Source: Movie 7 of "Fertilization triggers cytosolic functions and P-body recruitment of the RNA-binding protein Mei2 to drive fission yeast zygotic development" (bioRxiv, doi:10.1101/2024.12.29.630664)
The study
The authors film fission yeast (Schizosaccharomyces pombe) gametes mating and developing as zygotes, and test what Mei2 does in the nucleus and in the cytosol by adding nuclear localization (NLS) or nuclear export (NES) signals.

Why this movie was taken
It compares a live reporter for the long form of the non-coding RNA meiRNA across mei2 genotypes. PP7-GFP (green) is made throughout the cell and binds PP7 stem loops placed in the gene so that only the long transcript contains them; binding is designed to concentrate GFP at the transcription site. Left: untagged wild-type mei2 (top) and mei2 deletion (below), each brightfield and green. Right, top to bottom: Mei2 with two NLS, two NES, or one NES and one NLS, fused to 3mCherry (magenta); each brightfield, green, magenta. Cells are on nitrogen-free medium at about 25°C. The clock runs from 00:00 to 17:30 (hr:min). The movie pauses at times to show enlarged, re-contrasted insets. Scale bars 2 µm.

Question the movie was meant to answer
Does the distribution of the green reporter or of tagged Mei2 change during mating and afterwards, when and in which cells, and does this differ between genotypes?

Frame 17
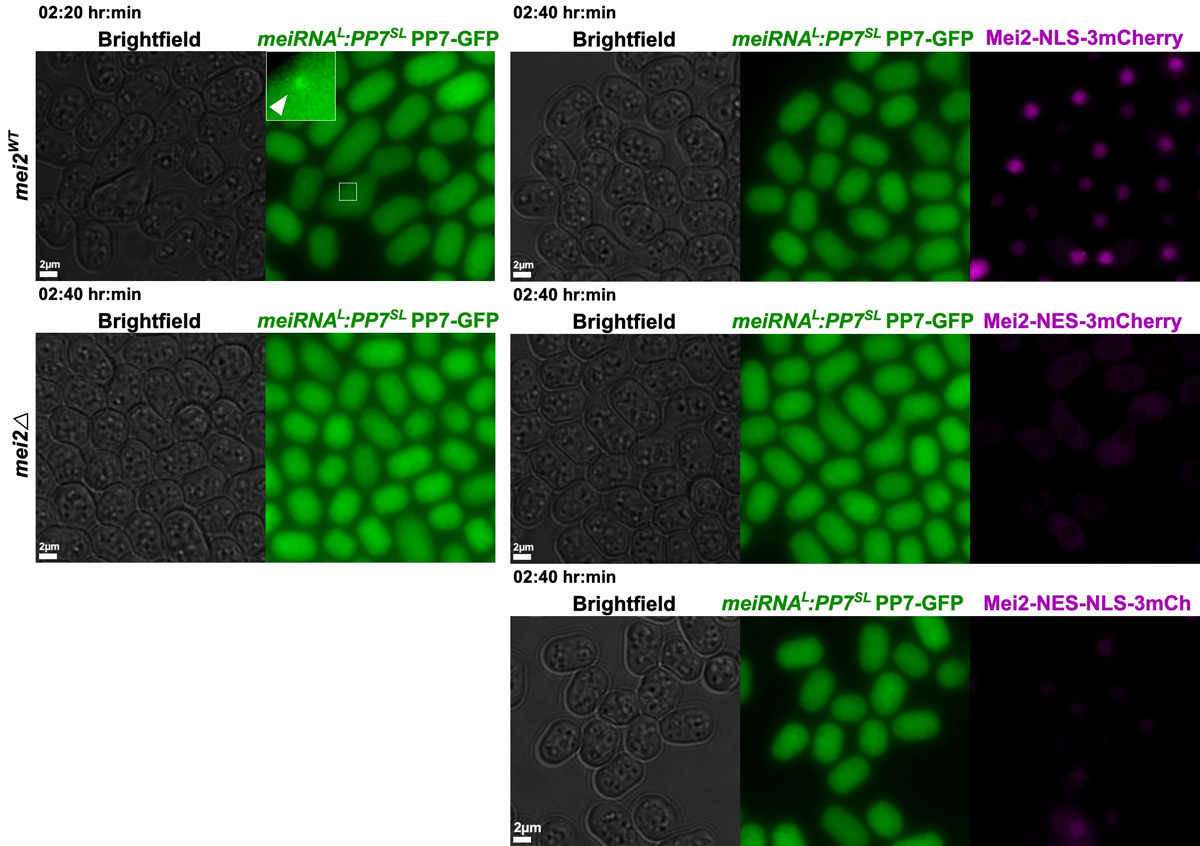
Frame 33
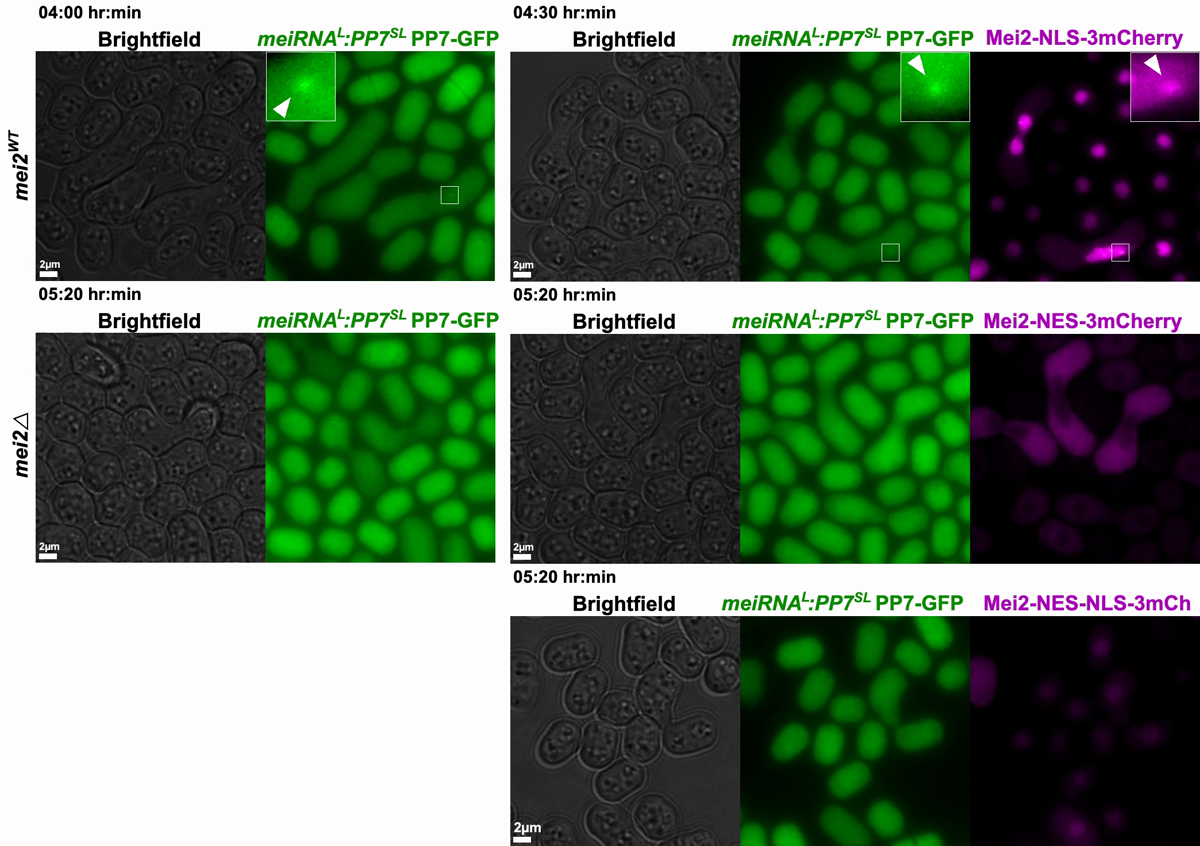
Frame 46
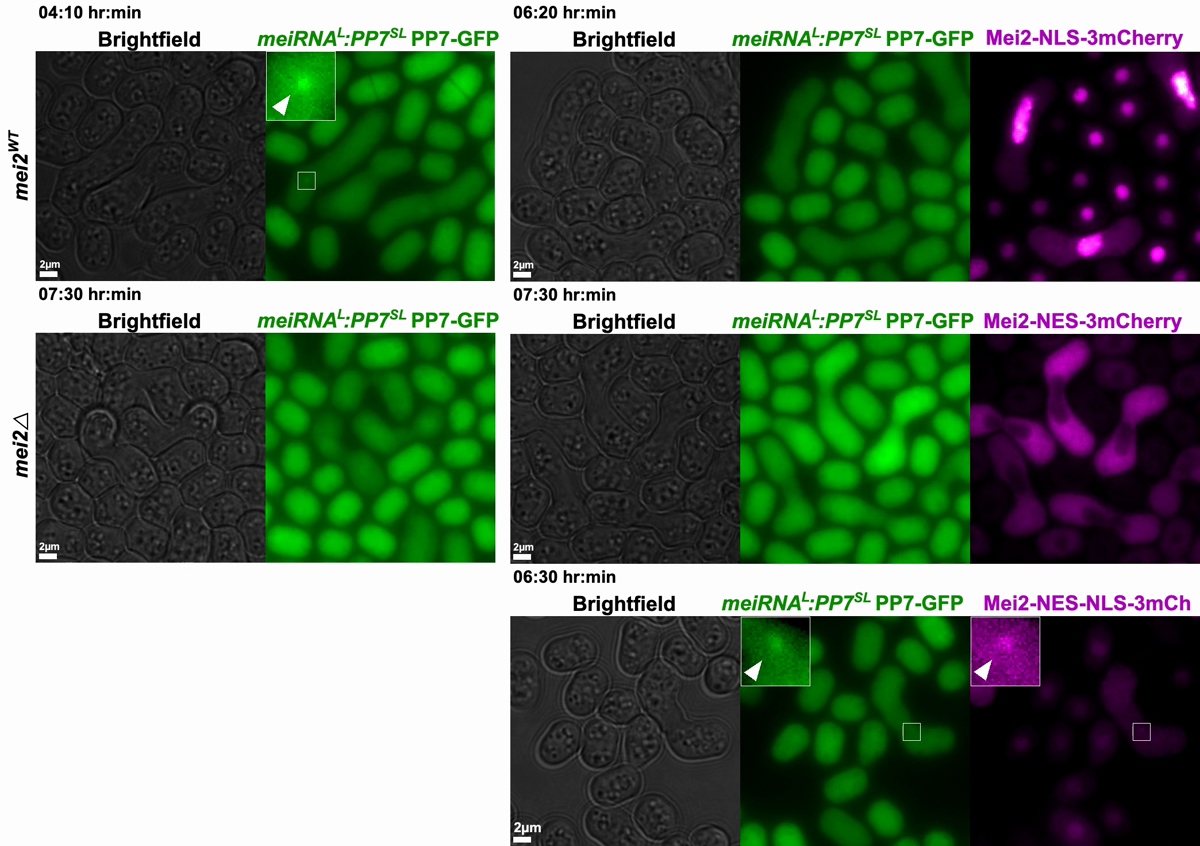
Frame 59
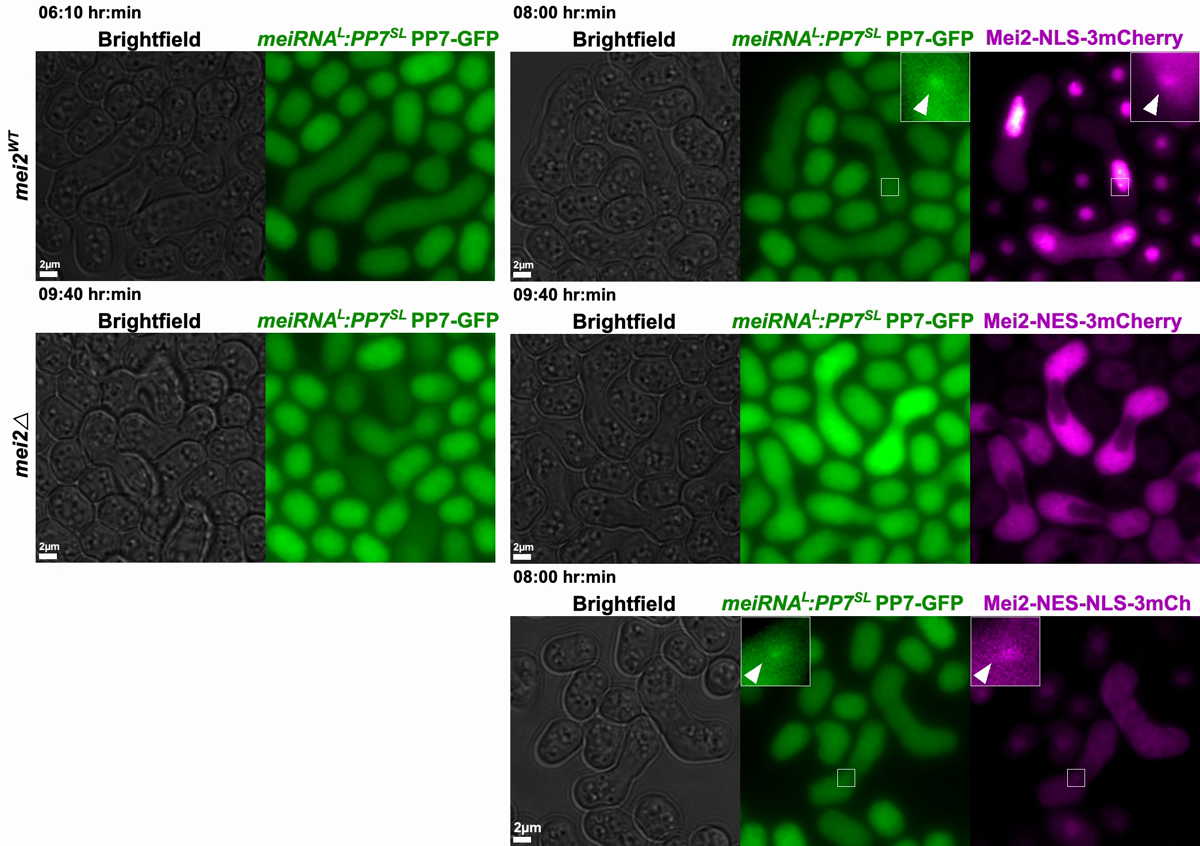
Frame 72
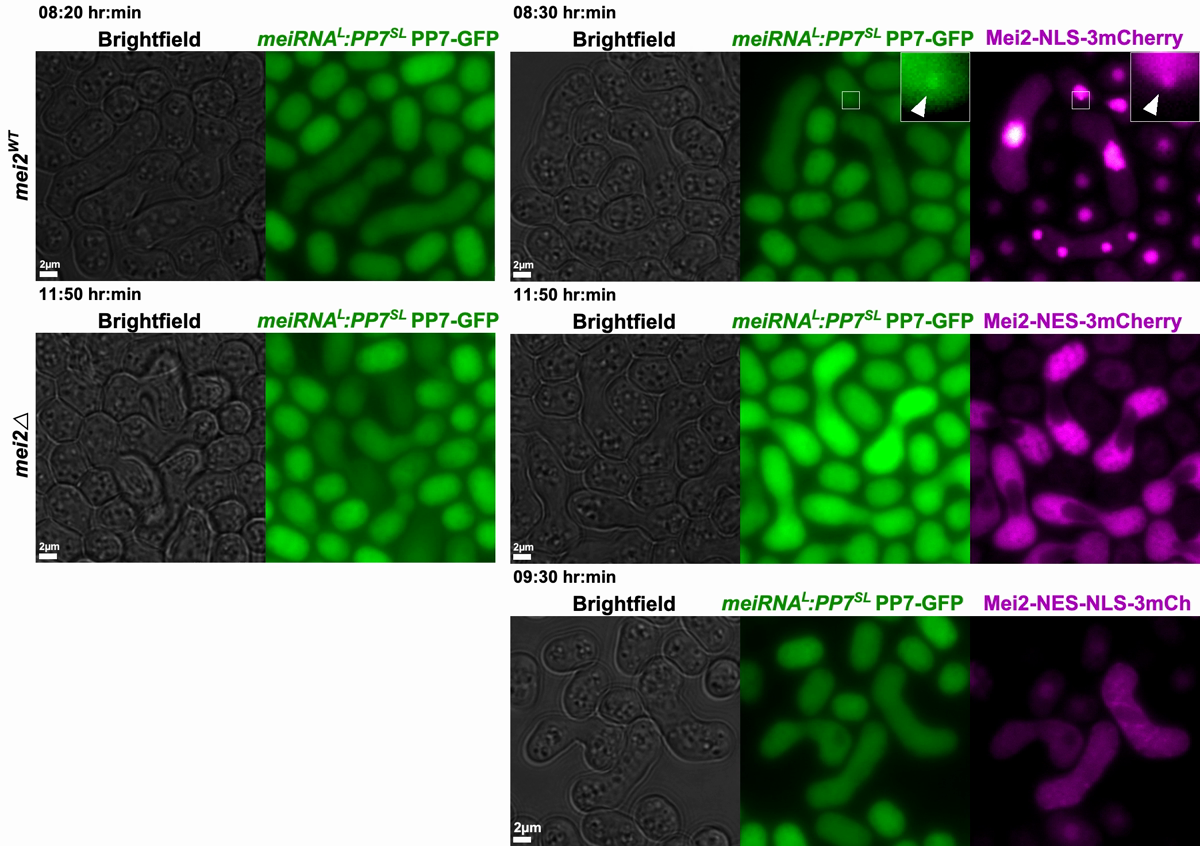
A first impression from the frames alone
Mei2-NLS reaches the cytosol at fusion despite two NLS, and nuclear signal falls while cytosolic signal climbs as each zygote approaches meiosis I. Seen: faint cytosolic Mei2 in both partners from about 02:30 but not in unmated neighbours. In the third zygote the nucleus is very bright at 11:00, then dims stepwise to 12:40 while the surrounding cytosol brightens. The first zygote behaves similarly before 07:20, and the last-mated one begins to by 17:30. A rise from import saturation alone would not lower the nuclear signal. Inference: a zygotic change, perhaps Mei3 inhibiting Pat1, releases or exports Mei2, and release increases near the end of horsetail movement. Nuclear thickness changes and display saturation could contribute.

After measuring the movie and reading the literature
Nuclear proteins shift outward before meiosis I
In mated fission yeast, nucleus-targeted Mei2 first appears in the cytosol around cell fusion and then shifts further from nucleus to cytosol in the last one to two hours before the first meiotic division, but a plain nuclear marker protein does much the same, so the late shift is probably not special to Mei2.

Two caveats come first. No test here separates export from weaker import, and the control that a Mei2-specific late release needs came out against it.

Mei2 drives zygotic development; two nuclear localization signals make loss of its nuclear confinement visible. The observation holds. In the one zygote followed from before fusion, cytosolic signal rises from background at about 02:50. Five unmated neighbours stay near background until 03:10; two then show a trace by 03:50. Before meiosis I, cytosolic signal rises 1.5- to 1.9-fold in 4 of 4 zygotes and nuclear excess falls in 4 of 4, while whole-cell signal grows 8-20%. The brightest nuclear signal falls in 3 of 4. Directions survive other colour-map weights. The shift repeats in 3 of 3 zygotes of Movie 5, and its cytosolic part in 2 of 2 of Movie 6. It is not a separate step in the one usable sfGFP-tagged zygote.

Is the late step about Mei2? Probably not only. In Movie 1, where Mei2 is untagged, the marker NLS-mTagBFP2 shifts outward before meiosis I in 4 of 4 zygotes: cytosol up about a quarter to a third, nuclear excess down by half or more, total down 10% or less, with an unmated nucleus nearly steady. Figure 1C of the paper shows the Mei3 nucleocytoplasmic ratio dropping at the same stage. Two proteins disagree: cytosolic Pcn1 stays flat in 2 zygotes and Pat1-NLS in 1, in the same cells where Mei2 shifts. Chromatin binding of Pcn1 and loss of Pat1 could hide a change.

The early phase fits the paper, which reports fertilization-triggered, Mei3-dependent export of Mei2-NLS-sfGFP and a cytosolic increase during development. The proposal that the same signal strengthens late is not supported: Mei3 peaks about 90 min after fusion and falls. Figure 3H and S3D-E show stills that include grey cytosol at 300 min, but no plot of the nuclear fall was found.

The nearest known event, virtual nuclear envelope breakdown, is at anaphase II, and a review says transport is maintained through meiosis I. What remains new is a partial, earlier outward shift shared by at least one simple nuclear marker. Its cause is untested: reduced import, retention loss, nuclear shape, or export. Nothing is shown for native Mei2.

Deciding test: confocal stacks of Mei2-NLS beside inert double-NLS reporters of small and large size, with photoconversion and nuclear volume, from horsetail to anaphase I.

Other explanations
1. Late, Mei2-specific export or lost retention: about 20%. For: Pcn1 and Pat1 cytosol flat in 3 same-cell comparisons. Against: NLS-BFP shift in 4 of 4 zygotes, Mei3 curve, no late step with sfGFP in 1 of 1.
2. Change of nuclear shape or volume (horsetail rounding up) with passive re-equilibration: about 10%; would also affect BFP; nuclear volume was not measured.
3. Nuclear loss plus cytosolic synthesis without transfer: about 7%; conserved totals make it less economical, not excluded.
4. Focus, display or saturation only: about 3%; directions survive colour-map weights and repeat in other movies, though widefield adds noise.
Not the known anaphase II virtual envelope breakdown itself: the shift starts before meiosis I, while Pcn1 collapses (ratio 1.6-1.7) only around meiosis II.
A 3mCherry tag effect on how much Mei2 remains nuclear until late is compatible with any of these. The reader is right that import saturation alone would not lower nuclear signal, but reduced import would.

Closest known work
Nearest, source preprint 10.1101/2024.12.29.630664 (opened): same protein and fusion-triggered, Mei3-dependent export, plus cytosolic increase. Left over: nuclear fall with cytosolic rise before meiosis I, and its sharing by NLS-BFP.
PMC4735346, virtual nuclear envelope breakdown review (passages opened): nuclear proteins mix with cytosol at anaphase II, and transport is said to be maintained through meiosis I; the present partial shift starts earlier, and is not a full mixing.
PMC6789587, meiRNA review (passages opened): Mei2 shuttles and forms the horsetail dot; no pre-meiosis I exit in the passages read.
Found, not opened: PMC7712896 (anaphase II barrier breakage), PMC4109790 (Spo5 nuclear export), PMC7815208, PMC4077057, PMC4359684.

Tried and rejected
My first-draft conclusion that the late shift is Mei2-selective was withdrawn: NLS-BFP in Movie 1 contradicts it. Bleaching or focus as sole cause: whole-cell Mei2 is not lost. Colour-map weight: tested 0.4-1.0, directions unchanged. Paused frames removed using clocks and frame differences. Not usable: the Movie 3 right zygote, whose outline seems to include background, and Movie 6 nuclear Mei2, which is saturated. Measurements against the simple story: Z4 nuclear peak did not fall; two neighbours show trace cytosol at 03:50; Pcn1 and Pat1 cytosol flat while BFP rises; in Movie 3 one zygote's BFP dimmed (ratio 3.3 to 2.2) with cytosol nearly flat. Cannot be run here: photoconversion, Crm1 inhibition, 3D nuclear volume, native Mei2. Movie 9 (mei4-delta) was not opened.

